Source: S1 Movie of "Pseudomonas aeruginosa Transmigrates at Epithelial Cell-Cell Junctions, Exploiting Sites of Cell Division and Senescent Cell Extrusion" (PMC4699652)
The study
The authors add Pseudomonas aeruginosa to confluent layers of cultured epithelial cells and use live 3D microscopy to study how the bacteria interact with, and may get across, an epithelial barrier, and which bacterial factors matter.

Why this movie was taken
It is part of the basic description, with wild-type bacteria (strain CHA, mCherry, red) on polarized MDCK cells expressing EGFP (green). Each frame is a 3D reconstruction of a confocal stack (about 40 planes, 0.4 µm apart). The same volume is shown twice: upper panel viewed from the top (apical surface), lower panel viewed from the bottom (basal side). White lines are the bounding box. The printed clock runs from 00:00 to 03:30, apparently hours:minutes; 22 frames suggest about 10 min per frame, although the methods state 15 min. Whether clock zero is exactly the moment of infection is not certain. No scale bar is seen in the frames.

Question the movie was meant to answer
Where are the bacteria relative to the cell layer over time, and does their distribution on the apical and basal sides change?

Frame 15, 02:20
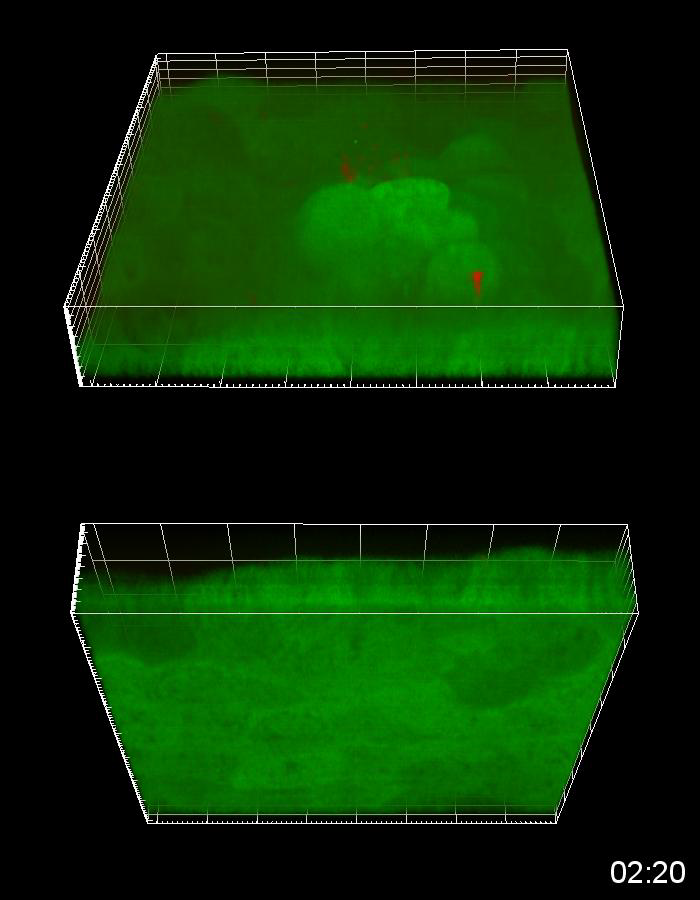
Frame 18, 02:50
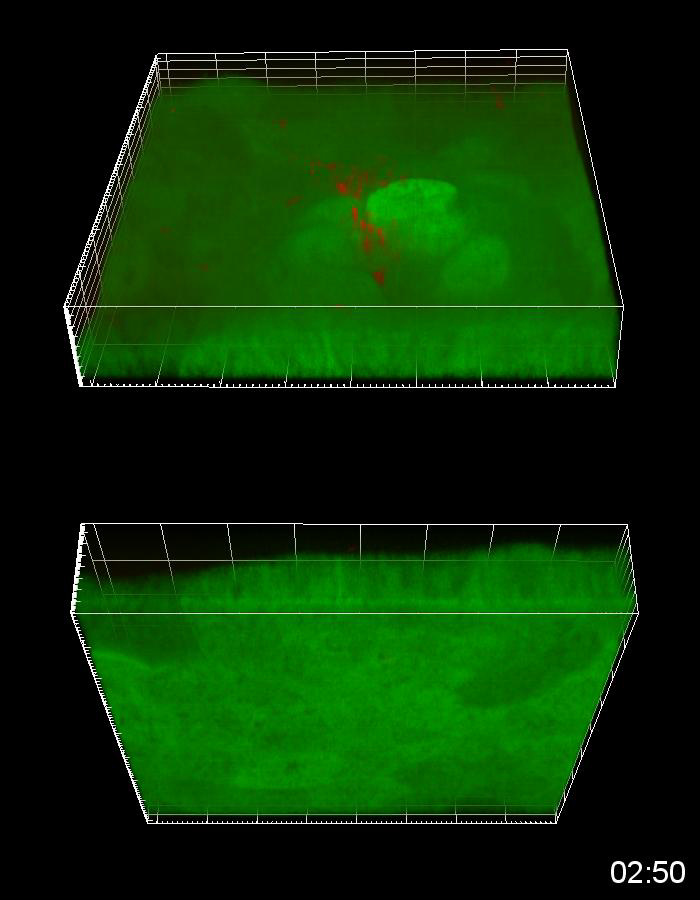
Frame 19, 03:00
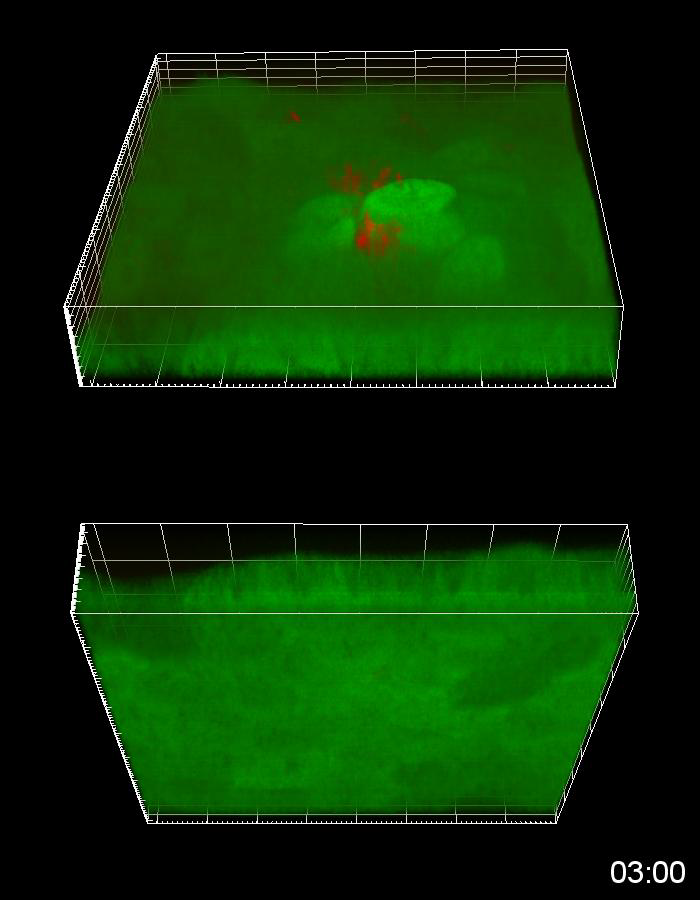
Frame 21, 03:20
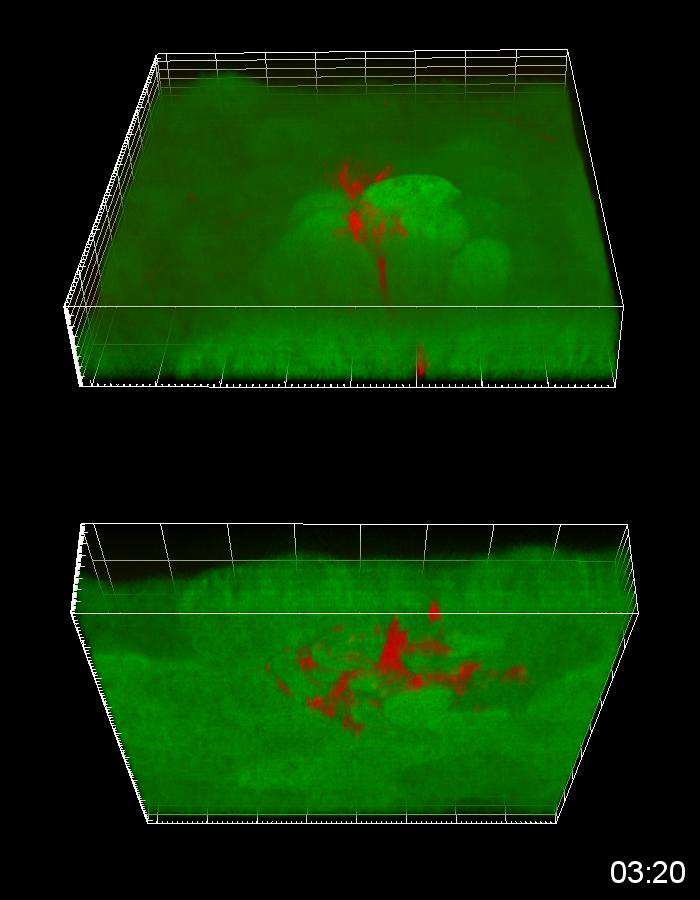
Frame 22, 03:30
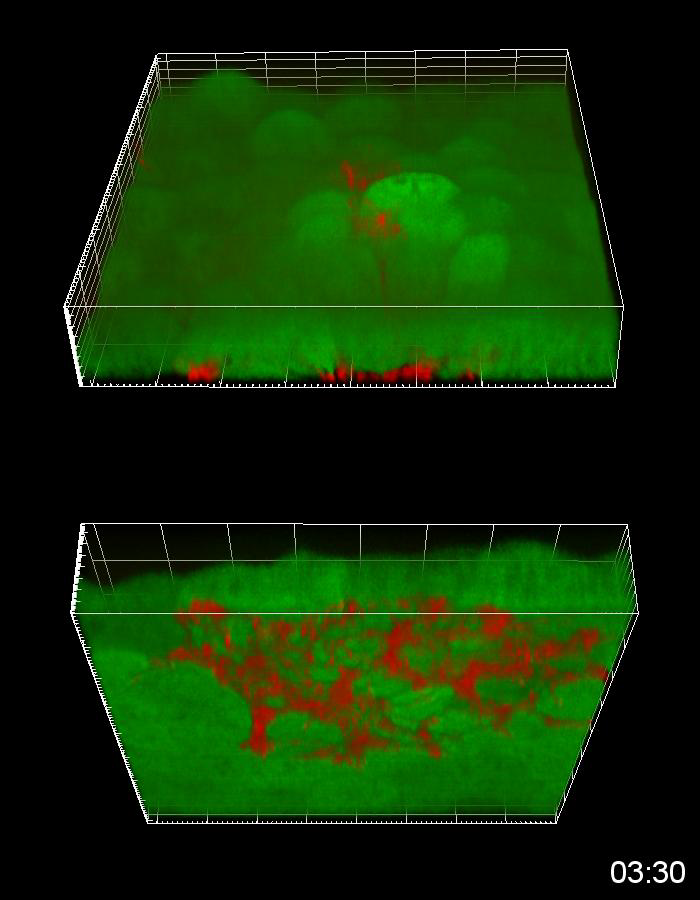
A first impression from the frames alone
Cells dome apically over a basal area that bacteria have not visibly reached. Seen: at 03:30 several rounded domes stand out together at the back left of the apical surface, ten minutes after the layer there looked much flatter. The two panels share the front face, so the back of the layer is the far part of the basal face, which is still free of mCherry at 03:30. At least the rearmost domes therefore seem to lie beyond the bacterial network. Faint swellings at the back left are already visible around 01:50-02:30, so part of the change may be exaggeration of existing relief. Inference: contraction or lost tension could travel through the epithelium ahead of the bacteria, by mechanical release, calcium or ATP signalling, or fluid movement under the layer. A few basal bacteria too sparse to detect are an alternative.

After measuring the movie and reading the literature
Cells bulge just beyond bacteria seen beneath them
In the last frame of one movie, two cells at the back of a kidney cell layer bulge upward (one newly, one more than before) roughly 4-31 µm beyond the nearest bacteria visible underneath, a gap that a fast-moving, unseen bacterium could have crossed within one frame.

What is missing comes first. The claim that cells react ahead of bacteria needs raw stacks, a reporter of toxin or signal, and a second movie. None was available: this is one movie, one invasion, and mainly one final interval.

What is seen is narrower than the first reader wrote. Of three domes at the back, D2 is new at 03:30, D1 is an older relief that grows, and D3 is within ordinary variation. A blind count over all 21 intervals goes against "several new domes": the last interval has four brightening patches, and others have up to five. Only amplitude stands out, with D2 and D1 the two strongest changes in the film. A small shift at frame 21 also clouds D1's earlier rise.

Both do lie beyond visible bacteria. Mapping the two panels onto one plane puts the near rim of D2 4-15 µm and that of D1 22-31 µm from the nearest basal red, depending on assumed apical height, threshold and rim. There is no red above noise under the rear cells, and basal green there hardly changes. Change far from the bacteria is larger in the last interval, though the distance at which it peaks depends on the assumed height.

Does distance mean the bacteria had not arrived? Not safely. The visible front moves 13-16 µm per frame, but the paper's own tracking gives single bacteria or raft leaders about 2 µm/min, up to about 6 (Fig 5B), enough to cross these gaps in ten minutes. S4 Fig shows scattered bacteria ahead of the dense network. The rendering shows surfaces, so bacteria between cells can be hidden. In S7, one cell loses focal contacts across its width while bacteria line one side. So I favour toxin-driven rounding by unseen leaders, inferred and not shown. Relay of lost tension or calcium, and independent rounding, remain possible; D1's long drift favours the latter for that cell.

The paper prints the domed frame in Fig 1A without comment. It reports that rounding follows basolateral access, measuring retraction in the five lowest planes only. The nearest other paper opened, on Listeria mounds in MDCK, has uninfected neighbours push infected cells up over many hours. What is left as new is small: two cells in one movie doming beyond visible bacteria. It is a lead for column-by-column height measurement in the raw stacks.

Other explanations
A) Relay through the sheet (lost tension, calcium or ATP, fluid), about 20%. For: two strongest apical changes lie beyond visible bacteria, far change is larger in the last interval, D1 rises early. Against: number of brightening patches is not unusual; S6 and S7 (1 cell each) show basal damage only close to bacteria; the 11% Lifeact drop one frame before entry in S6 sits on an earlier drift; no reporter tested.
B) Independent rounding, division or extrusion, about 15%. For: D1 predates invasion and drifts up for hours; patches occur in most intervals without basal bacteria; divisions and deaths are equally common uninfected (Fig 2D-E). Against: D1 and D2 are the two largest changes and share one interval.
C) Display, focus or placement error, about 10%. For: frame-21 base shift, one oblique rendering, distance depends on assumed apical height. Against: discrete cell shapes in 22-21 with flat patches steady.

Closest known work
PMC4699652 (source, opened): same movie; ties rounding and cytoskeletal loss to basal bacteria and injection from cell edges. Left as new: only apical doming beyond visible bacteria, 2 cells in 1 movie. PMC9257086 (opened, passages): nearest other paper; Listeria in MDCK, uninfected neighbours squeeze infected cells into mounds at 16-24 h. Same cell type and neighbour mechanics; there infected cells rise, over hours, with an intracellular bacterium. Not opened, abstract openings only: PMC10790754 and PMC7891116 (rotavirus, calcium signals to uninfected neighbours), PMC5584975 (ExlA toxin, calcium and cadherin cleavage).

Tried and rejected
Two camera fits with residuals up to about 20 px or bound parameters were dropped for plane homographies. Apex-row tracking locked onto grid lines. Left-right mismatch of panels was rejected by front-face red. Faint basal bacteria at thresholds down to 12 moved the front by only about 0.03 of the depth. The claim of an unusual number of new domes was tested blind and rejected (4 patches; other intervals 0-5). D3 was dropped as within variation. S2 as a repeat was rejected: bottom view, with visible bacteria varying strongly between frames.

